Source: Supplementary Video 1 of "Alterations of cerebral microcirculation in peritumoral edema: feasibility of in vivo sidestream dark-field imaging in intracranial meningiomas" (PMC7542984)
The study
The authors used a handheld sidestream dark-field (SDF) video microscope during surgery on adults with WHO grade I convexity meningiomas, with or without peritumoral brain edema. They imaged the cortical surface around the tumor before and after its removal, measuring vessel density and blood flow.

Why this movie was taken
It is an example recording from the peritumoral edema area of one patient in the edema group (patient 7). Whether it was taken before or after resection is not stated. The probe, held by a retractor arm, touches the living cortex. Green light (530 nm) is absorbed by hemoglobin, so red blood cells look dark on a gray background; vessel walls are normally not visible. No dye is used. Imaging depth is about 500 µm. It is a single grayscale panel. The methods give 20 s clips and a field of 1280 × 960 µm; the frame interval of this file is not stated, and no clock or scale bar is printed.

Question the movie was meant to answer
What do the small vessels and the blood flow in them look like in the cortex next to this tumor?

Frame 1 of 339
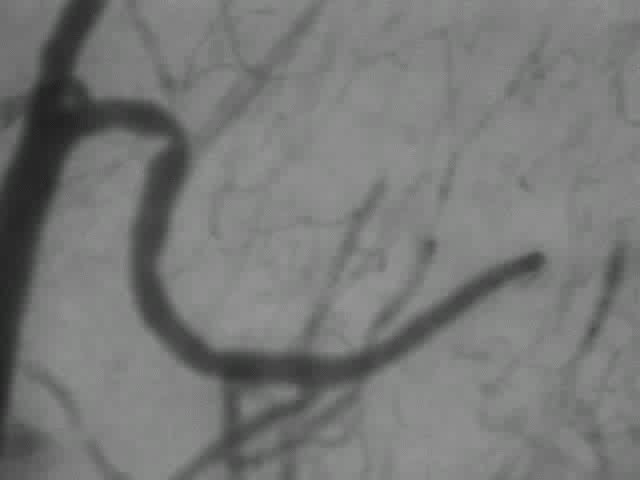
The blood supply of the living cortex beside the meningioma is on view, traced by hemoglobin in red cells, so each dark band is a column of blood rather than a vessel wall. Pial arterioles normally run over the surface and dive into the cortex to feed capillaries, where oxygen is exchanged; venules collect the blood and return it to surface veins. In peritumoral edema, extra fluid and raised tissue pressure could compress small vessels or spread them apart, and the recording tests whether the bed stays filled and flowing.

At this moment the larger vessels hold dense, unbroken blood columns. If the full stated field is shown, a trunk widens from about 70 µm to over 100 µm where it connects with a winding branch. The branch itself narrows from roughly 65 to 45 µm and ends bluntly, probably where it turns down into the cortex or, if it is a venule, where it rises out of it. Fainter vessels cross beneath or beside it, probably deeper or holding less blood. Between them lie fine, capillary-sized threads, some broken or beaded, which may reflect gaps between red cells or vessels leaving focus. A still frame cannot show flow or its direction, so artery and vein remain undecided, and it cannot show whether the pale spaces between vessels reflect edema.

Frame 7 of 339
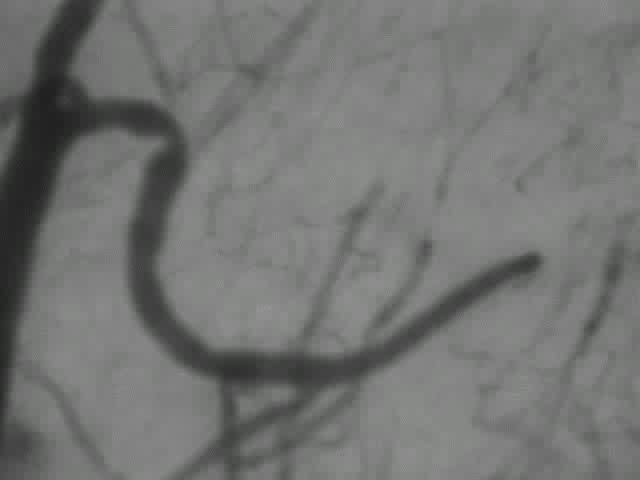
Blood is already visibly moving in one small vessel. In the thin vessel beside the trunk's lower end, whose blood column is roughly 30 µm wide if the full field is shown, a short pale gap interrupts the red cells. Over these frames the gap slides about 90 µm along the vessel, away from the trunk side, until the column behind it fills the visible length. The gap is probably plasma with few red cells, which hardly absorbs the light, carried between two groups of cells. A fixed narrowing or a patch out of focus would not travel.

Near the blunt end of the winding branch, a capillary-sized thread that was little more than a dot now shows as a longer hooked line, probably because red cells entered it; a slight focus change or video compression could also reveal so faint a line. In the beaded vessel beyond that end, the dark segments change in length and strength, as expected when cell-rich and cell-poor blood passes, but these few frames do not settle its direction.

The trunk and winding branch hold continuous columns of unchanged width, so neither constriction nor emptying is visible. Their dense packing hides individual cells, so a full column alone does not prove flow.

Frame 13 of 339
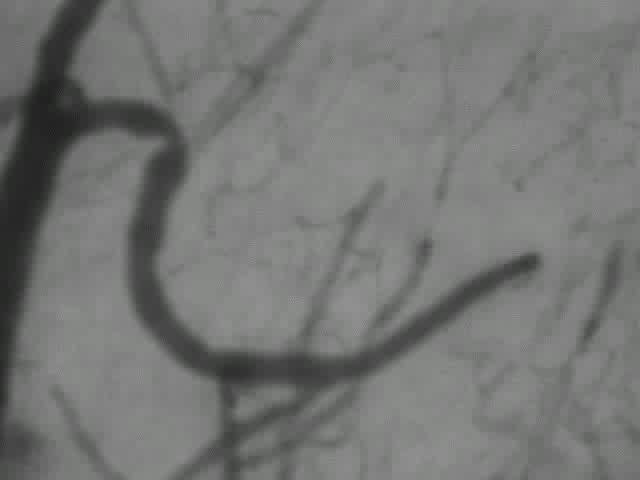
A second plasma gap enters the thin vessel beside the lower trunk, travelling the same way as the one just before it. The red-cell column was continuous at the start of this interval; then its trunk-side stretch cleared over a few frames, leaving a blunt end that shifted along the vessel, away from the trunk. This is probably the tail of a red-cell train followed by plasma, with flow carrying both away from the trunk side. Constriction or loss of focus could also hide a stretch, but the rest of the vessel stays sharp and the pale stretch moves.

The hooked thread near the blunt end of the winding branch stays visible as a line and is only slightly fainter, so whatever filled it has not yet passed. Short threads beside the mid-field vessels became clearer meanwhile, so capillary filling is uneven and shifting rather than falling everywhere.

The trunk and winding branch stay full at steady width, and their flow remains unreadable.

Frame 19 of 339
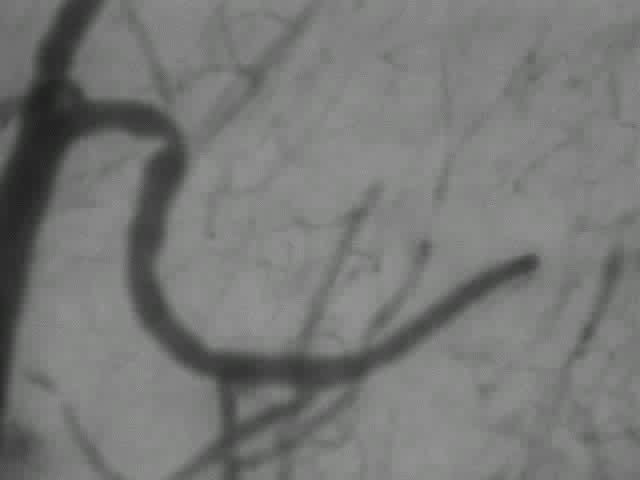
A second train of red cells is entering the thin vessel beside the lower trunk, which strengthens the earlier reading that its blood flows away from the trunk side. The first train's tail keeps retreating along the vessel, while in the stretch just cleared a faint thread appears, then thickens into a short dark segment whose leading end also creeps away from the trunk. A plasma-rich gap travels between them. Refilling of the same stretch argues against lasting constriction or focus loss.

The tail moves roughly 40 µm in six frames if the full stated field is shown. That seems gradual, but without a known frame interval it gives no reliable speed. If this vessel branches from the trunk, the trunk would be supplying it, as an arteriole does; it may instead only pass beneath, so the trunk's identity stays open.

Elsewhere, fine threads still vary in filling, while the trunk and winding branch remain full at steady width.

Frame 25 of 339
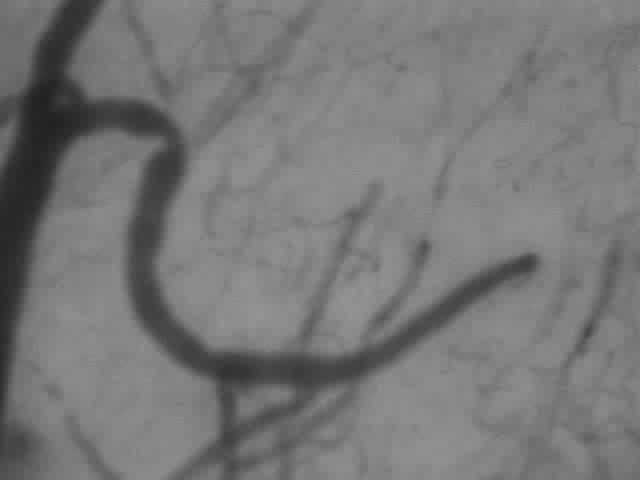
The thin vessel beside the lower trunk keeps passing blood away from the trunk side, but its second red-cell train proves to be only a short cluster. The cluster leaves the stretch it had just entered and shrinks to a small, fainter spot further along, with pale vessel on both sides. Ahead of it, the first train's tail retreats by a similar distance, roughly 30 µm if the full field is shown. Their matched advance fits cells and plasma carried in one slow stream, probably with few red cells entering upstream; why so few enter cannot be seen.

The winding branch gives its first hint of flow. In its last, straighter limb a faint pale patch runs toward the blunt end over about four frames, probably a cell-poor stretch of blood. It covers roughly 60 µm per frame, about ten times as far as the cells in the thin vessel, so the two carry blood at very different rates.

The hooked thread near that end has now faded almost to a dot, so its filling was brief, although focus can also hide so faint a line. The branch keeps the same notch at its sharp bend, which suggests a fixed kink or twist rather than active constriction. The trunk stays full, its flow still unreadable.

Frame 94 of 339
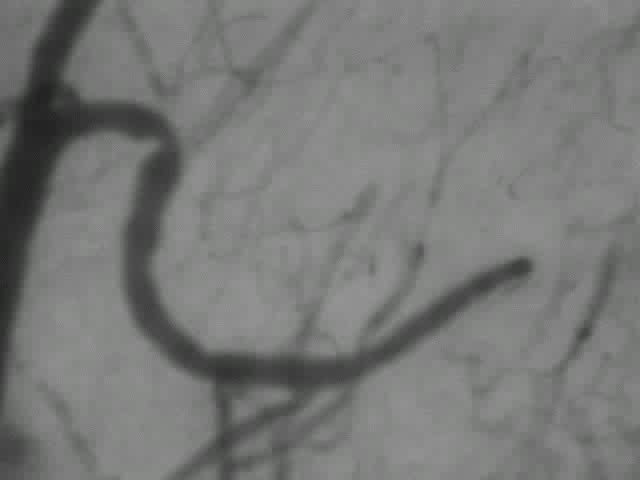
The small vessels are not supplied steadily: flow in the thin vessel beside the lower trunk first runs, then almost stops. Several plasma gaps pass along it, one of them long, at about 7–12 µm per frame if the full field is shown. From about frame 82 the long gap lingers at the vessel's visible far end and the cells behind it barely advance, so at frame 94 the vessel holds a faint, nearly continuous thread that is almost stationary. Refilling therefore does not prove that flow is brisk. A brief obstruction downstream, low driving pressure or pressure from the probe could each produce the pause.

The winding branch shows flow more clearly. Around frames 39–46 a pale patch runs along its last limb to the blunt end, near 60–80 µm per frame. Blood thus travels from the trunk side toward the place where the branch probably dives, which suits an arteriole; a venule rising there would carry blood the other way.

The straight mid-field vessel pales along its shaft while its tip stays dark, probably because it carries fewer red cells, though a local depth change is possible. The vessels sway together, but the branch keeps its width and fixed notch, so no lasting constriction is visible.

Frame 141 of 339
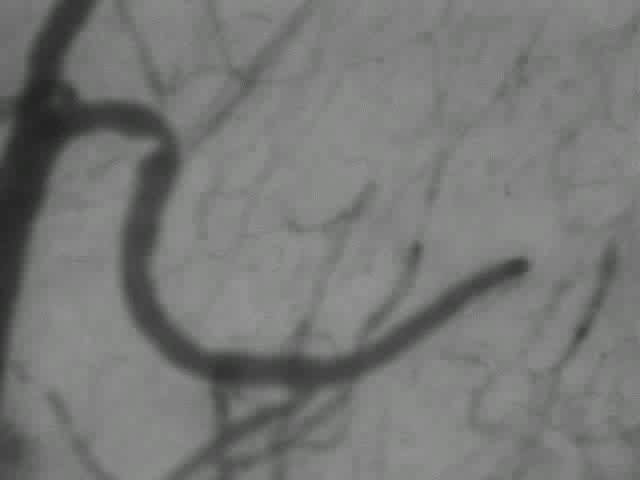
Flow in the thin vessel beside the lower trunk recovers from its pause. Its cells creep at only about 1–3 µm per frame until roughly frame 118, then plasma gaps and red-cell trains move off again at about 7–10 µm per frame, still away from the trunk side. The halt was therefore temporary, which argues against a lasting plug. At this moment a dark column lies ahead of a paler gap, with a short, faint segment behind it on the trunk side.

The beaded vessel beyond the blunt end also reveals its direction. Its darkest segment keeps its place, but between that segment and the vessel's upper end pale gaps slide repeatedly away from the dark segment, near 7–10 µm per frame. The dark segment is thus probably a bend, overlap or shallower stretch that moving blood passes through.

In the straight mid-field vessel a short dark segment now stands at the end near the winding branch, with a paler stretch ahead of it. The curved thread at its tip reads as one continuous line, while the hooked thread near the blunt end has faded to a dot. Red cells are probably shifting between paths rather than falling everywhere. The winding branch stays full at steady width and keeps its notch.

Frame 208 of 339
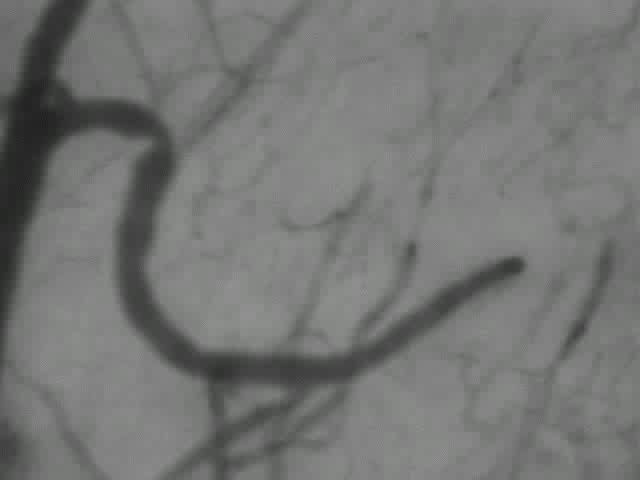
The straight mid-field vessel shows its flow directly. Just after frame 141 a pale gap crosses its shaft and clears the tip within about six frames, while a dark column follows from the end near the winding branch and refills the shaft. Blood therefore moves toward the tip, probably where the vessel turns down or joins another, at roughly 40 µm per frame if the full field is shown. The traveling gap means that red-cell supply, not only focus, changes this vessel's darkness.

The thin vessel beside the lower trunk passes two more clear plasma gaps, at about 7–10 µm per frame, and ends the interval as a slender, nearly continuous thread that reaches almost to the trunk's edge. A connection with the trunk looks plausible, but the thread could still pass beneath it.

In the beaded vessel beyond the blunt end, pale gaps still leave the fixed dark segment in the same direction, but they now travel only about 4–5 µm per frame, half their earlier pace. This slowing is local, since the thin vessel keeps its speed for most of the interval. The winding branch remains full, with width and notch unchanged through repeated sway.

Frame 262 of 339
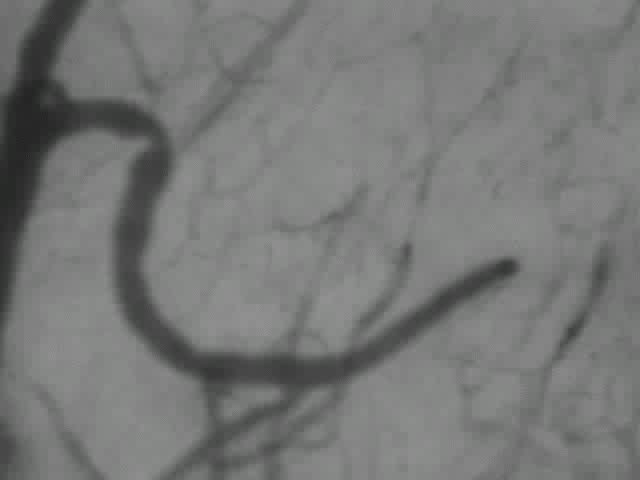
Red cells keep arriving in bursts, but the fine vessels no longer behave alike. The thin vessel beside the lower trunk passes two further plasma gaps, away from the trunk side and mostly at about 7–10 µm per frame, refilling after each; by frame 262 it is pale again on the trunk side while the column ahead stays dark. The recurrence weighs further against a lasting plug there.

The beaded vessel beyond the blunt end is slowing instead. Its pale gaps still slide away from the darkest segment, which keeps its place, but their pace has dropped to about 3 µm per frame. Reduced pressure difference along this path, a growing obstruction downstream or contact pressure from the probe could explain it; the movie shows the slowing, not its cause.

The straight mid-field vessel darkens and pales again along its shaft, as expected if gaps keep crossing it, though focus could contribute. In the last limb of the winding branch, faint patches continue to run toward the blunt end, so the larger feeder keeps flowing while this small vessel slows. The branch moves with the tissue but keeps its filling, width and notch, so no narrowing is evident.

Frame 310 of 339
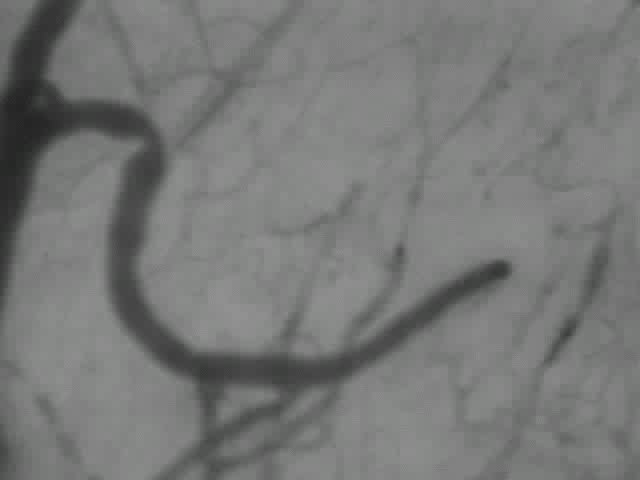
Flow in the beaded vessel beyond the blunt end comes almost to a stop. Its last pale gap leaves the darkest segment slowly around frame 275, and from about frame 290 the dark and pale stretches hardly change position. The dark stretch also lengthens on the upstream side, which could mean that red cells are packing behind slow blood. The vessel remains visibly filled, so filling and flow have come apart here.

The rest of the bed does not stop with it. The thin vessel beside the lower trunk passes several plasma gaps at about 5–9 µm per frame, and at frame 310 it carries a short dark cluster, then a paler gap and another segment farther along. The stall is thus probably local, downstream of or within the beaded vessel, rather than a fall in pressure across the whole field, although uneven probe pressure remains possible.

Fine threads between the trunk and winding branch, and above its first bend, are more distinct. Red cells may have filled some of these, though slightly crisper focus could reveal others, so recruitment is not established. The winding branch and its notch keep their form, so no constriction is evident.

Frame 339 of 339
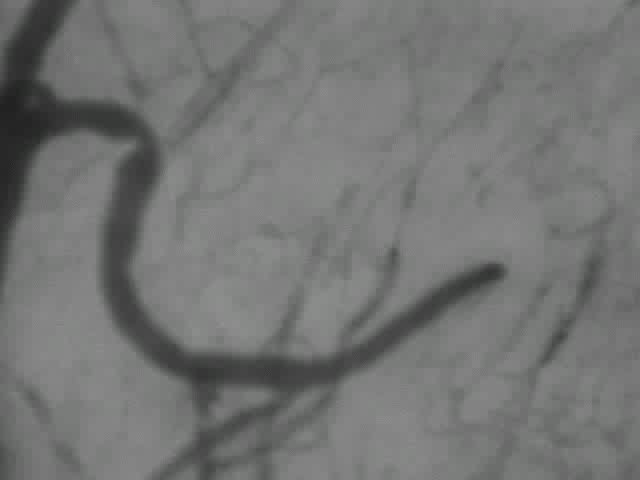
The recording ends with one small vessel moving and another nearly still. The thin vessel beside the lower trunk continues to carry separate groups of red cells away from the trunk side, about 6–8 µm per frame; at the last frame it holds a dark segment toward the trunk, a pale gap and another segment ahead. The beaded vessel beyond the blunt end keeps almost the same dark and pale stretches throughout, so its blood has hardly moved since the earlier slowing.

The curved thread at the tip of the straight mid-field vessel has largely faded while short threads beside it became clearer. Red cells have probably redistributed between neighboring paths, although small focus changes could contribute. The winding branch and its notch keep their form through the sway, so the notch is probably a fixed bend.

Overall, this cortex keeps its larger surface vessels full and without visible collapse. The winding branch carries blood toward its blunt end, while the small vessels receive it in bursts, with one temporary near-stall and one slowing that lasts to the end. Without a comparison area or a known frame interval, the clip cannot show whether edema makes the fine vessels sparser or slower.

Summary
Beside the meningioma, larger surface vessels stay filled while small vessels carry red cells in bursts and sometimes nearly stop. No clock is given, so times are frame numbers; distances assume the full stated field. The winding branch keeps its width from frame 1 to 339; the trunk drifts partly out of view, which is tissue or probe movement, not emptying. Pale patches in the branch's last limb run toward its blunt end (clearest at frames 39–46), near 75 µm per frame.

The thin vessel beside the lower trunk passes more than a dozen plasma gaps, all away from the trunk side, typically about 7 µm per frame. It nearly stalls at about frames 82–118, then recovers. The straight mid-field vessel pales between frames 19 and 94, and a gap crosses it toward its tip at frames 141–147. In the beaded vessel beyond the blunt end, gaps move at about 9 µm per frame until about frame 145, half that by frame 208, and hardly at all after frame 290.

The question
The movie answers partly. In this field, the cortex has a wide trunk, a winding branch and a mesh of fine vessels, many faint or broken. Flow and direction can be read in the branch's last limb and in the thin, straight and beaded vessels, but not in the trunk. Flow toward the blunt end suggests that the branch is an arteriole, if it dives there and truly joins the trunk. The thin vessel moves blood about ten times more slowly than the branch and both small vessels show stalls, so sluggish, intermittent flow is supported for them.

If these 339 frames span the stated 20 s, the branch carries blood at about 1.3 mm/s and the thin vessel at about 0.12 mm/s. For comparison, penetrating vessels in rat cortex carry 1–10 mm/s (PMC8454982), and mouse cortical capillaries average 0.71 mm/s, ranging from 0.11 to 3.63 (PMC6636997). The thin vessel would then be slow, but species and vessel type differ. Without a normal area or a paired before-and-after clip, the movie cannot show that density is reduced or that edema is responsible.

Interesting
First, the beaded vessel slows progressively and nearly stops while the thin vessel and branch keep flowing. A local downstream obstruction, a changed pressure difference between connected paths, or probe contact could explain it; pressing the probe can slow or stop venular flow (PMC2915944). The slowing is clear, its cause unknown. Repeating the recording with measured contact force, and with leukocyte labels in an animal model, would separate these.

Second, the thin vessel's bursts and its temporary near-stall could reflect uneven red-cell partition at an upstream branch, a passing white cell, or low local perfusion pressure. Confidence in the intermittency is high. Timed, faster recording with labeled plasma and leukocytes could distinguish the causes.

Third, the beaded vessel's darkest segment stays in place even while gaps slide beyond it during the faster phase. It is therefore probably a bend, overlap or shallower stretch rather than a standing clot, although slow packing may lengthen it after frame 280. Depth-resolved angiography would test this.

